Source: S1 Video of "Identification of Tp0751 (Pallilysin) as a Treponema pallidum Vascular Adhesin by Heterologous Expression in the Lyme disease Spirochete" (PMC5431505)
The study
T. pallidum, which causes syphilis, cannot be cultured continuously. The authors put its surface protein Tp0751 into a non-infectious, adhesion-attenuated strain of Borrelia burgdorferi lacking the adhesin BBK32, and test how the bacteria behave at blood vessel linings with and without flow.

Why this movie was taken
It is one of three representative flow chamber movies (S1-S3). GFP-expressing B. burgdorferi (green) are perfused over a confluent monolayer of primary human umbilical vein endothelial cells (HUVEC), labelled with CellMask Deep Red membrane dye (red), at 1 dyn/cm2, typical of postcapillary venules. The strain is not stated in the caption or frames; it may be the attenuated parent, a control strain with BBK32, or the Tp0751 strain. Spinning disk confocal, 25x lens, one panel with a black border; acquired at about 15 frames per second. The printed clock runs from zero to just under 2 min, though its last digits are hard to read. The scale bar value is not legible.

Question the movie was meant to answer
How do bacteria of this strain move over endothelial cells under flow, and do any slow, pause or stay at the surface?

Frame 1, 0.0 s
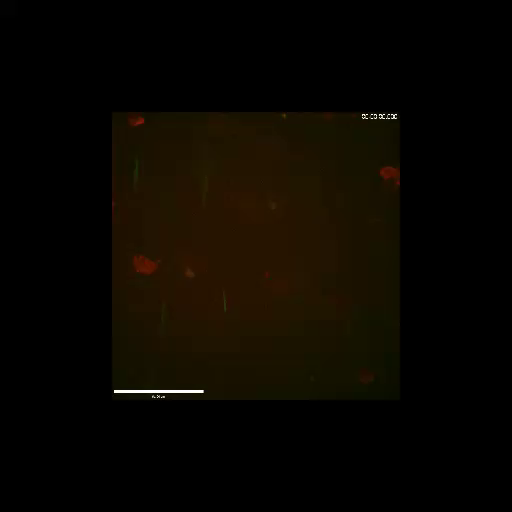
Spirochetes are being carried over a cultured vessel lining at a shear typical of postcapillary venules, where *B. burgdorferi* is known to attach and leave the blood. Each bacterium is a long, thin, flat-wave cell. Drag pushes it along, and only cells close to the endothelium can form bonds through surface adhesins. In mouse microvessels, BBK32 and fibronectin mainly support brief tethering and slow dragging along the wall, while stationary adhesion is a rarer, mechanistically distinct step (PMC2542414); a review credits BBK32 with a part in all three (PMC5318424). The experiment asks whether Tp0751 can replace that function, but the strain here is unstated, so behaviour alone must be judged.

At the start, few bacteria are in view, and several GFP signals are faint streaks sharing nearly one axis, as expected if the flow carries cells along during the exposure. One streak, below the mid-level of the field, is thinner, sharper and slightly tilted; that bacterium may be slower or nearer the focal plane, and one frame cannot tell which. Flow direction is also undetermined.

The HUVEC layer gives only a dim CellMask haze without clear borders. The few bright, compact patches are probably rounded or damaged cells, or debris, that took up more dye. Small spots with mixed signal could be autofluorescent debris, so I would not call them attached bacteria.

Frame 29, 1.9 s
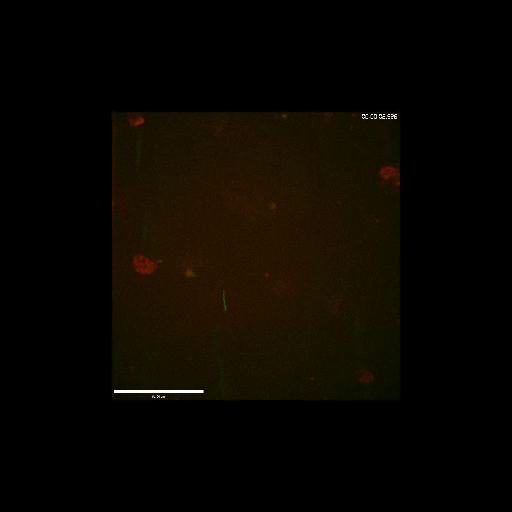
One spirochete is held at the endothelial surface while others are swept past. The sharp bacterium from the opening frame keeps its place, length and slight tilt for about two seconds, settling the earlier doubt: it is not merely drifting near focus. Its bonds must balance the drag at this shear, and no creeping is visible, so this looks more like a stationary hold than bond-to-bond dragging. Because neither end visibly swings, it is probably gripped at several points, though a single upstream anchor with drag aligning the rest could look similar.

The other bacteria appear as faint, longer streaks along the flow axis, each at a new place and gone about 0.3 s later. They are probably carried above the surface, or contact it too briefly to slow. I cannot link one streak to the next, so speed and flow direction remain open. One attached cell cannot identify the adhesin or strain. The HUVEC layer shows no visible response.

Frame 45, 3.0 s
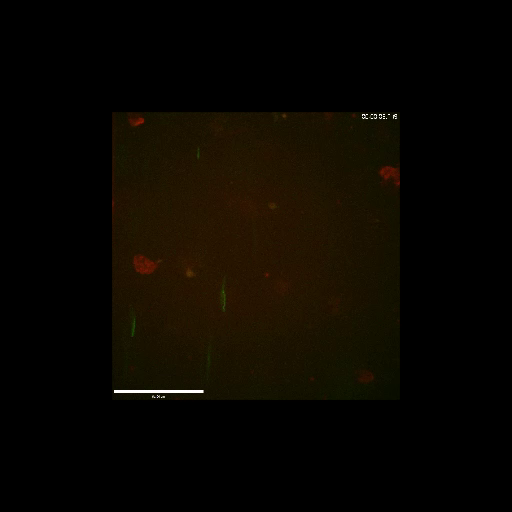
The held spirochete keeps its grip for roughly another second, but the flow is now turning it. The end toward the lower edge of the field shifts slightly sideways while the opposite end barely moves, so the tilted cell comes to lie along the flow axis. This weakens my suggestion of grip at several points. It fits better with adhesion near the upper end and drag aligning a looser remainder, though the swing is small. If that is right, flow probably runs from the upper toward the lower edge. The cell still does not creep.

A much brighter GFP body appears beside it for a single frame and is gone 0.2 s later, so it did not stay; it may be a clump or a bacterium near focus. The faint extension above the held cell at the end is probably another bacterium passing over it, not lengthening. Two short, sharp streaks elsewhere may be slower cells near the endothelium, but they have not yet proved to be attached.

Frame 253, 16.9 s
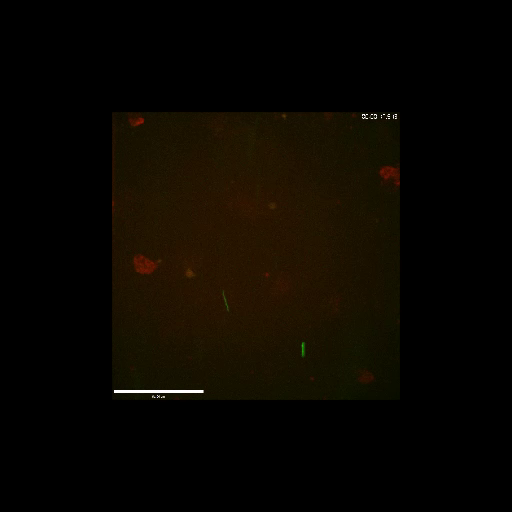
The held spirochete stays anchored for roughly another 14 s, so its adhesion to the endothelium is long-lived and stationary at this shear. Its upper end nearly keeps its place while the rest pivots: at about 5 s the lower end swings out within half a second to a lean of roughly 20 degrees, far more than the 6 degrees or so at the start, then wavers by small amounts as the body changes from bent to nearly straight. This strengthens the case for a grip near the upper end with a looser remainder. The alignment with flow I described at 3.0 s was therefore only temporary. Drag alone would favour alignment, so the returning tilt probably reflects weak contacts farther along the cell, or bending by its periplasmic flagella; the frames do not separate these.

Neither of the two short, sharp bacteria I flagged is captured. One travels down the field from 3.0 to 3.8 s, covering about four held-cell lengths in the first 0.2 s and then two and a half in each of the next three. That is slow transport close to the endothelium, or a weak contact that did not hold. It shows that flow runs toward the lower edge. The bright, compact bacterium at 16.9 s moves faster, just over four held-cell lengths per 0.2 s since 16.5 s, so its sharpness does not mean a pause. The HUVEC layer is unchanged.

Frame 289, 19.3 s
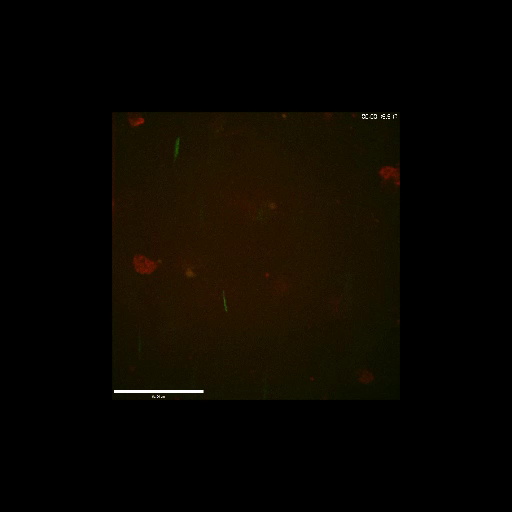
The held spirochete is behaving like a weathervane: its upper end stays anchored while the rest swings freely across the flow. Within about 0.8 s the lower end crosses from one side of the flow axis to the other; the cell then lies nearly along the flow, briefly bowed, and by 19.3 s has returned most of the way to its earlier tilt. Such easy movement to both sides weakens my idea of lasting contacts farther along the body and favours one adhesive region near the upper end, with flow probably running toward the lower edge. Drag would restore alignment, while periplasmic flagellar bending or small flow disturbances probably push the cell off axis. The adhesion resists this without visible creep.

The bright, compact bacterium downstream is gone within 0.4 s, so it was not captured. Another bright cell appears near the rounded HUVEC or debris at 18.5 s and is gone by 18.9 s. A third, farther upstream at 19.3 s, cannot yet be judged. No second lasting attachment is seen.

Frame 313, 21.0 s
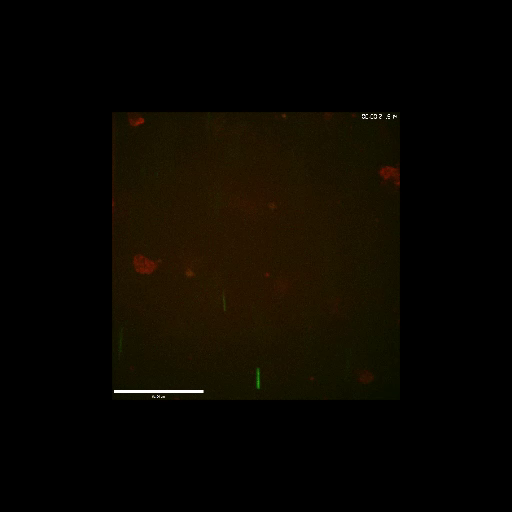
The held spirochete keeps its grip for another 1.7 s while drag brings it back toward the flow axis. Its upper end stays fixed, its lower end moves inward by a small amount, and it does not creep, which again fits one upstream adhesive region with a loose remainder. Its GFP signal fades, most clearly after 20.1 s. The cell has probably lifted or rolled slightly out of the optical section, because GFP loss or bleaching should be slower; this is not evidence of detachment.

The candidate upstream at 19.3 s is carried about six held-cell lengths toward the lower edge in 0.2 s, and as far again in the next 0.2 s, so it was not captured. Brighter bacteria at 20.1, 20.4 and 20.7 s do not hold position either. One of them can be followed from 20.5 s: it advances a little over six held-cell lengths per 0.2 s and becomes the sharp cell near the lower edge at 21.0 s. That cell is therefore in full transport, not slowing on the endothelium, and a sharp outline only says that a bacterium lies close to the focal plane.

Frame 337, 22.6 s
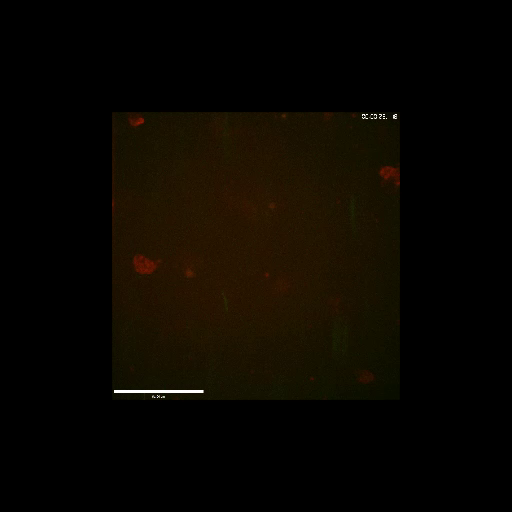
The held spirochete keeps its grip, now for more than 22 s since the start, and rocks from side to side without creeping. Its lower end crosses the flow axis by about 21.5 s, stays slightly reversed at 21.8 s, then swings back past its starting tilt by 22.6 s. The upper tip appears to shift a little the opposite way, so I would revise the fixed upper tip in my earlier notes: the adhesive region may lie somewhat below it, leaving a short free end upstream and a longer one downstream. The cell is faint, and flexing of its wave-shaped body could mimic this. GFP stays dim, consistent with the body lying partly out of focus.

The sharp bacterium near the lower edge is gone by 21.2 s, so it was not captured. Brighter cells at 22.0 and 22.3 s also fail to hold. Broad, diffuse GFP bodies pass upstream and downstream of the held cell without displacing it; they may be out-of-focus bacteria or clumps.

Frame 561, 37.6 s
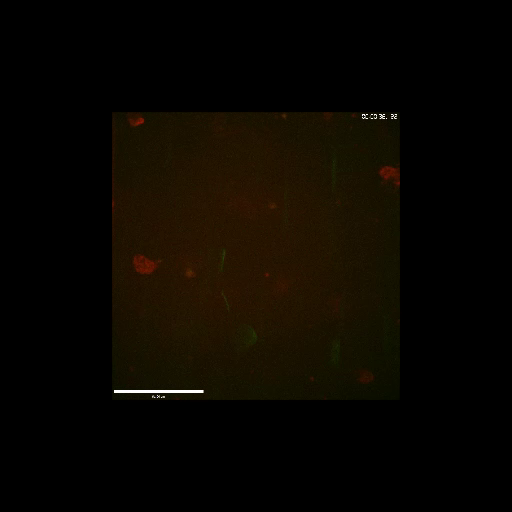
The held spirochete stays anchored for another 15 s, bringing its attachment to more than 37 s without visible creep. It still behaves as a tethered lever: tilted at 27.6 s, on or slightly past the flow axis at 30.1 s, then tilted again and leaning furthest by 37.6 s. Its upper tip repeatedly shifts opposite to the lower tip, by about half as much. This strengthens my revision that the adhesive region lies below the upper tip, perhaps a third of the way along. GFP is strong again at 27.6 s and dims by 37.6 s, so the earlier fading was not bleaching or GFP loss; the cell probably rocks through the focal plane.

Other bacteria, including two sharp ones at 30.1 s, are gone by the next sighting 2.5 s later, though shorter pauses would be missed. At 37.6 s a sharp bacterium lies just upstream of the held cell, as yet unproven as attached. A rounded GFP body downstream may be a clump, a coiled cell or a round form. The HUVEC layer shows no visible response.

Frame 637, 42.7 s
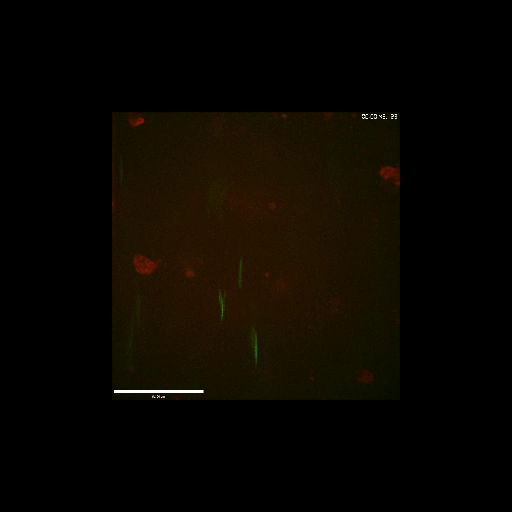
The held spirochete keeps its anchorage past 42 s while its body swings across the flow axis. It starts at its strong tilt, relaxes almost into line with flow by 39.3 s, stays near it until 41.0 s, and leans the opposite way by 41.8 s. The upper tip again moves opposite to the lower one and by less, which supports an adhesive region about a third of the way down, holding firmly yet allowing rotation. Drag probably returned the cell to the axis; flagellar bending or local flow disturbance could have carried it past.

At 42.7 s the anchored cell seems to form a fork. A longer, brighter bacterium is probably crossing over it, so I would not read this as division or confirmed cell-to-cell adhesion.

The upstream candidate and rounded GFP body are both gone by 38.5 s, so neither was captured. Brighter bacteria are more numerous at the end. One downstream lies near the same place at 41.8 and 42.7 s, but its elongated, slightly displaced signal could equally be two cells passing along one path.

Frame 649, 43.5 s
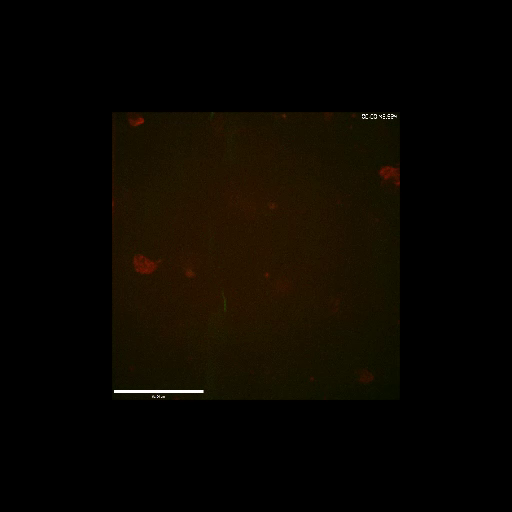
The crossing bacterium leaves and the held spirochete stays, confirming that the fork was two overlapping cells rather than division or lasting cell-to-cell adhesion. By 42.8 s a single thin cell remains at the anchorage, leaning to the other side of the flow axis, probably having swung back about the same pivot. Another, longer bacterium appears to pass over it at 43.2 s, again without dislodging it. By 43.5 s the held cell is kinked, its upper part oblique and its lower part lying along the flow, as expected if drag aligns a flexible downstream portion; flagellar bending could add to this. Attachment now exceeds 43 s without creep.

The bright downstream candidate is gone by 42.8 s, so two cells passing along one path is the better reading. An exceptionally bright bacterium and a dimmer one each shift about six held-cell lengths toward the lower edge between 43.1 and 43.2 s. Their matching displacements strengthen the inferred flow direction and suggest passive transport without measurable slowing.

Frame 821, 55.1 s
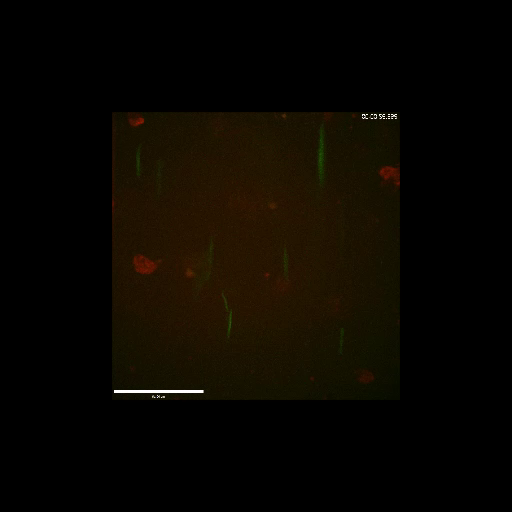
The held spirochete keeps its anchorage past 55 s with no creep, so its bonds continue to balance the drag. The kink at 43.5 s has gone by 47.3 s, leaving a nearly straight cell, so that kink was temporary bending of a flexible body. From 45.5 s on, the cell leans to its original side at every sighting. Swings between these widely spaced sightings would be missed, but the repeated lean suggests a preferred angle, perhaps set by natural cell curvature, a weak second contact or uneven flow over the endothelium.

More bacteria are in view at 55.1 s, but none is seen to join it as a lasting attachment. The sharp cell upstream at 49.3 s and the one just downstream of the held cell at 51.2 s are gone two seconds later. At 55.1 s another sharp bacterium almost meets the held cell's downstream end; contact, pausing and simple passage cannot yet be separated. The longest streak is probably a faster cell higher in the shear flow, beyond reach of endothelial receptors.

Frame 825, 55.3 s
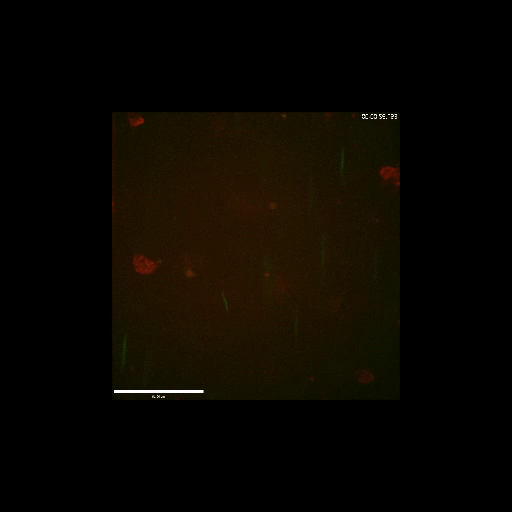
The held spirochete keeps its anchorage and its lean while the bacterium that almost met its downstream end is swept away, so that encounter was a passage, not cell-to-cell adhesion or capture at the endothelium. The neighbour is gone at the next sighting, and the held cell neither shifts measurably nor swings, so any contact between them was too brief or too weak to load its bonds noticeably. GFP stays sharp along the held cell.

Every other bacterium is also replaced within about 0.2 s. Near the rounded HUVEC or debris on one side of the field, successive sharp streaks could be one cell travelling downstream by about six, then three held-cell lengths. Taken literally, that would suggest slowing near the surface, but another bacterium following a similar path would look the same, so I would not call it an adhesive interaction. The longest, brightest streak disappears at once, consistent with fast transport above the endothelium. Stationary adhesion remains limited to one visible cell.

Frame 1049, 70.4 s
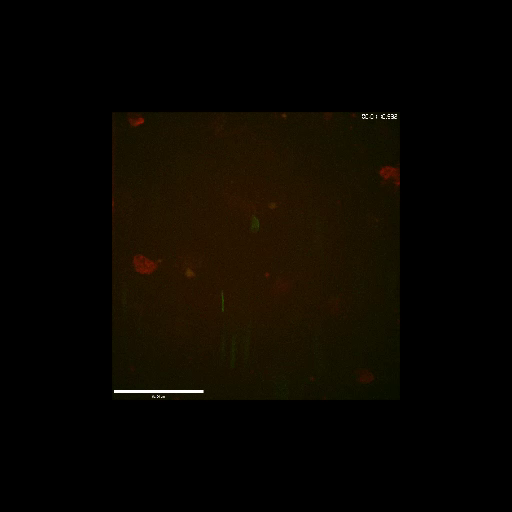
The held spirochete stays anchored past 70 s without creep, still pivoting about an upstream site. Its lower end crosses to the other side of the flow axis from 57.6 to 58.4 s, snaps back by 58.6 s and at 59.0 s reaches its steepest lean so far. It eases to roughly half of the 60.4 s lean by 62.9 and 65.3 s, leans more again at 67.9 s, and lies along the flow at 70.4 s. This weakens the fixed preferred angle I suggested at 55.1 s. The upper tip moves opposite to the lower by just under half as much, supporting an adhesive region in the upstream quarter to third.

That site is not perfectly fixed. After the violent swing it has moved sideways, across the flow, by about a twentieth of a body length, and it stays there from 61 to 69 s. Probably some bonds let go and others formed close by, although slipping of the attached membrane patch would look the same.

Passing bacteria also change orientation. One bright cell, followed from 62.7 to 63.1 s, reverses its slant while being carried downstream, so it is tumbling; long cells in shear are known to flip occasionally. The broad, slanted GFP shape at 70.4 s and the streak with an oblique side branch at 65.3 s may be similar cells, and clumps remain possible. No second attachment is seen.

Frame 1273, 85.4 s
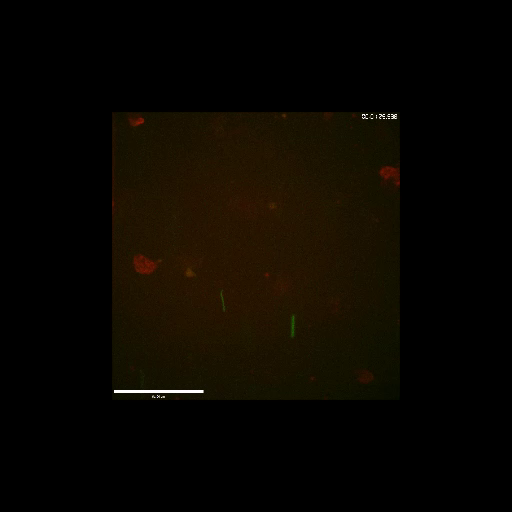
The held spirochete stays anchored past 85 s without creep, and finds a temporary balance on each side of the flow axis. It flicks across for about half a second at 71.5 s, lies close to the axis from 72 to 75.5 s, then crosses again and keeps a strong reversed lean for nearly six seconds, including 77.9 and 80.4 s. Between 81.4 and 81.6 s it snaps back to its original side. It drifts just past the axis from 83.8 to 85.0 s and is leaning to its original side by 85.4 s. Drag alone would align it, so the long reversed lean probably needs a weak second contact, whose sudden release would explain the snap; flagellar bending or the cell's own curvature could also do it.

The upper tip moves opposite to the lower by more than half as much, partly because the body bows at 80.4 s and hooks at its upper end at 85.4 s. The part that moves least still lies in the upstream quarter to third, so the adhesive region has probably not changed.

Broad, slanted GFP shapes at 75.4 and 77.9 s again suggest tumbling cells. The bright bacterium at 82.9 s is carried more than seven held-cell lengths in 0.2 s. Another, well to the side, moves as far between 85.2 and 85.4 s, so it too is passing and not attached.

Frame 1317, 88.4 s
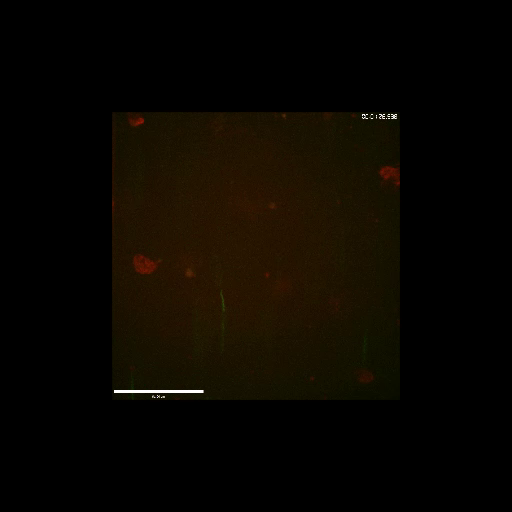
The held spirochete stays anchored past 88 s without creep, and its body now settles. From 85.4 to 88.4 s it keeps the lean to its original side at every sighting, with only slight straightening around 86.9 s. Earlier it could cross the flow axis in under a second, so this steadier pose suggests that drag is temporarily balanced, probably by a weak second contact or by the cell's own curvature. The hook at its upper end is gone by 88.4 s, so that was reversible bending.

The bright bacterium across the flow at 85.4 s is gone by 85.6 s, swept on as its earlier movement suggested. At 88.4 s the held cell seems to gain a faint tail about twice its own length. This is probably another bacterium passing downstream on the same line, smeared by transport during exposure, rather than elongation or a membrane tether, though one sighting cannot prove that. The other bacteria are faint streaks, and none holds its place.

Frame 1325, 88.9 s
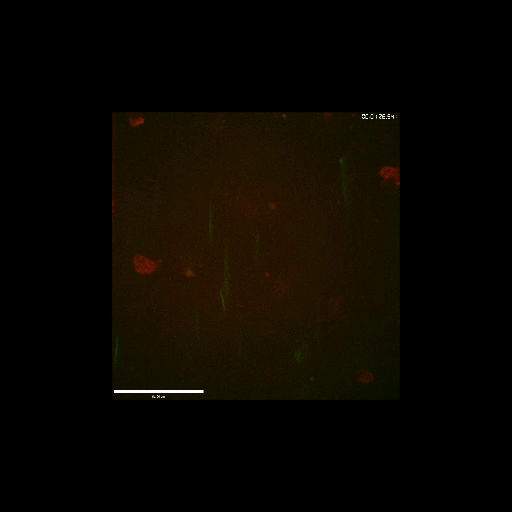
The held spirochete keeps its anchorage and its lean to the original side for about another 0.4 s while other bacteria stream past, so its adhesion still balances the drag without visible creep. The faint tail is gone within 0.2 s and the held cell keeps its length, confirming that the tail was a passing bacterium rather than elongation or a membrane tether. By 88.9 s another streak overlaps the held cell's upstream end, slightly to one side; it is probably a second passing cell and does not visibly shift the anchored body.

That streak is about two and a half held-cell lengths long. If the two bacteria are similar in size, the passing one moved at least one body length during the exposure, too fast for a firm hold.

More bacteria are now in view, but none has yet shown a second attachment. One streak has a compact, bright upstream end, and a broad GFP body lies farther downstream; both may be bent or tumbling cells, though the first could also have paused briefly before being swept on.

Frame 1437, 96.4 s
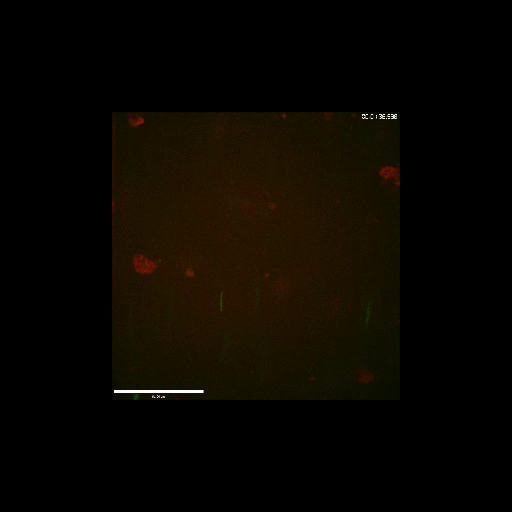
The held spirochete stays anchored past 96 s without creep and slowly gives up its lean. It keeps the original lean at 90.2 s, comes briefly almost into line at 92.7 to 92.9 s, leans slightly again, reaches the flow axis by about 95.5 s and is just past it, toward the other side, by 96.4 s. This return takes seconds, whereas several earlier swings took a fraction of one, so drag is probably working against a weak second contact that yields gradually, or against the cell's own curvature. The upper tip moves about half as far as the lower and in the opposite direction, so the adhesive region still lies in the upstream quarter to third. It has edged a little farther sideways and now lies about an eighth of a body length across the flow from where it began, which fits local renewal of bonds without downstream slip. GFP is dim at 93.9 s and recovers by 95.2 s, again consistent with rocking through focus.

No second attachment is seen. Faint bacteria near one side at 93.9 and 95.2 s could be one slowed cell, but two cells on one path are as likely, and neither remains at 96.4 s. A fairly sharp bacterium across the flow at 96.4 s is still unproven as attached.

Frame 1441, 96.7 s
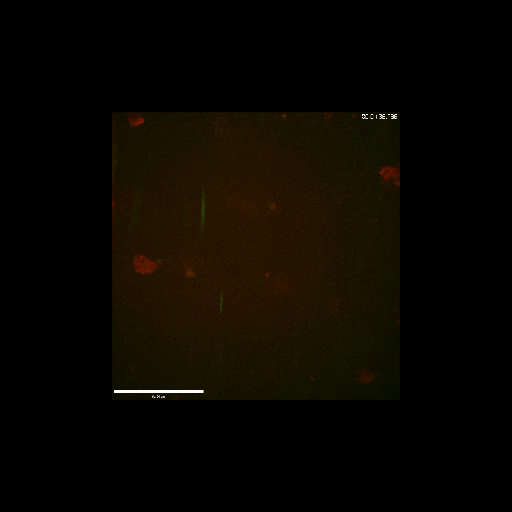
The held spirochete keeps its anchorage and its slight lean for another 0.2 to 0.3 s. Its lower end stays in place and any change in tilt is too small to call a swing, so its bonds are still balancing the drag without visible creep.

The fairly sharp bacterium across the flow at 96.4 s is already gone by 96.6 s, so it was not captured. Its sharpness probably meant only that it was near the focal plane or moving slowly near the endothelium. The bacterium at the downstream edge of the field has also left.

A new GFP streak, upstream and to one side of the held cell, is about twice its length. If the two cells are similar in size, this one moved about one body length during the exposure, which fits transport past the endothelium rather than a firm hold. A longer cell would also fit, and one sighting cannot exclude a brief contact. Lasting adhesion is still seen in only one cell.

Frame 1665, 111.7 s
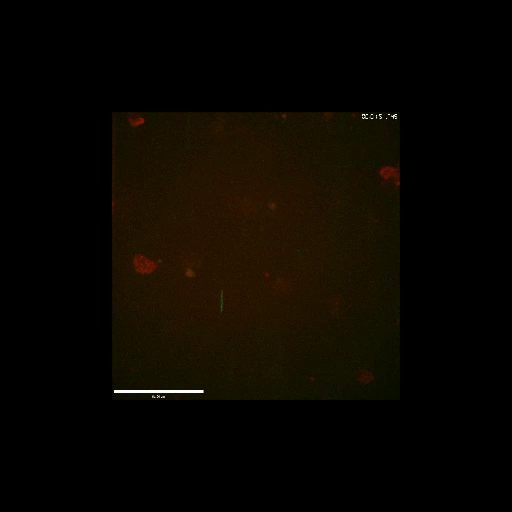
The held spirochete stays anchored past 111 s without creep and makes another swing about its adhesive site. It leans slightly past the axis, opposite to its original side, at 99.2 s and again at 101.7 s, with a brief return between them. It lies close to the axis at 102 to 103.5 s, swings out to its original side by 104.2 s, drops back to the axis at 106.0 s, keeps a small lean from 106.8 to 110.2 s with a slight bend near its upper end, and lies almost in line by 111.7 s. The upper tip moves opposite to the lower by only about a third as much, placing the adhesion in the upstream quarter to third. Drag probably brings the cell back into line, while flagellar bending or uneven flow pushes it off; any second contact must be weak enough to yield.

A very bright, compact bacterium comes down on the held cell at 100.3 to 100.7 s, overlaps its upstream end, and is beyond it by 100.9 s. Its slant reverses between sightings, so it is tumbling. The held cell keeps its grip, so the two either missed each other in height or touched too weakly to break the bonds.

The upper end is clearer at 111.7 s, probably because more of the body is in focus, not because it grew. No other bacterium keeps its place.

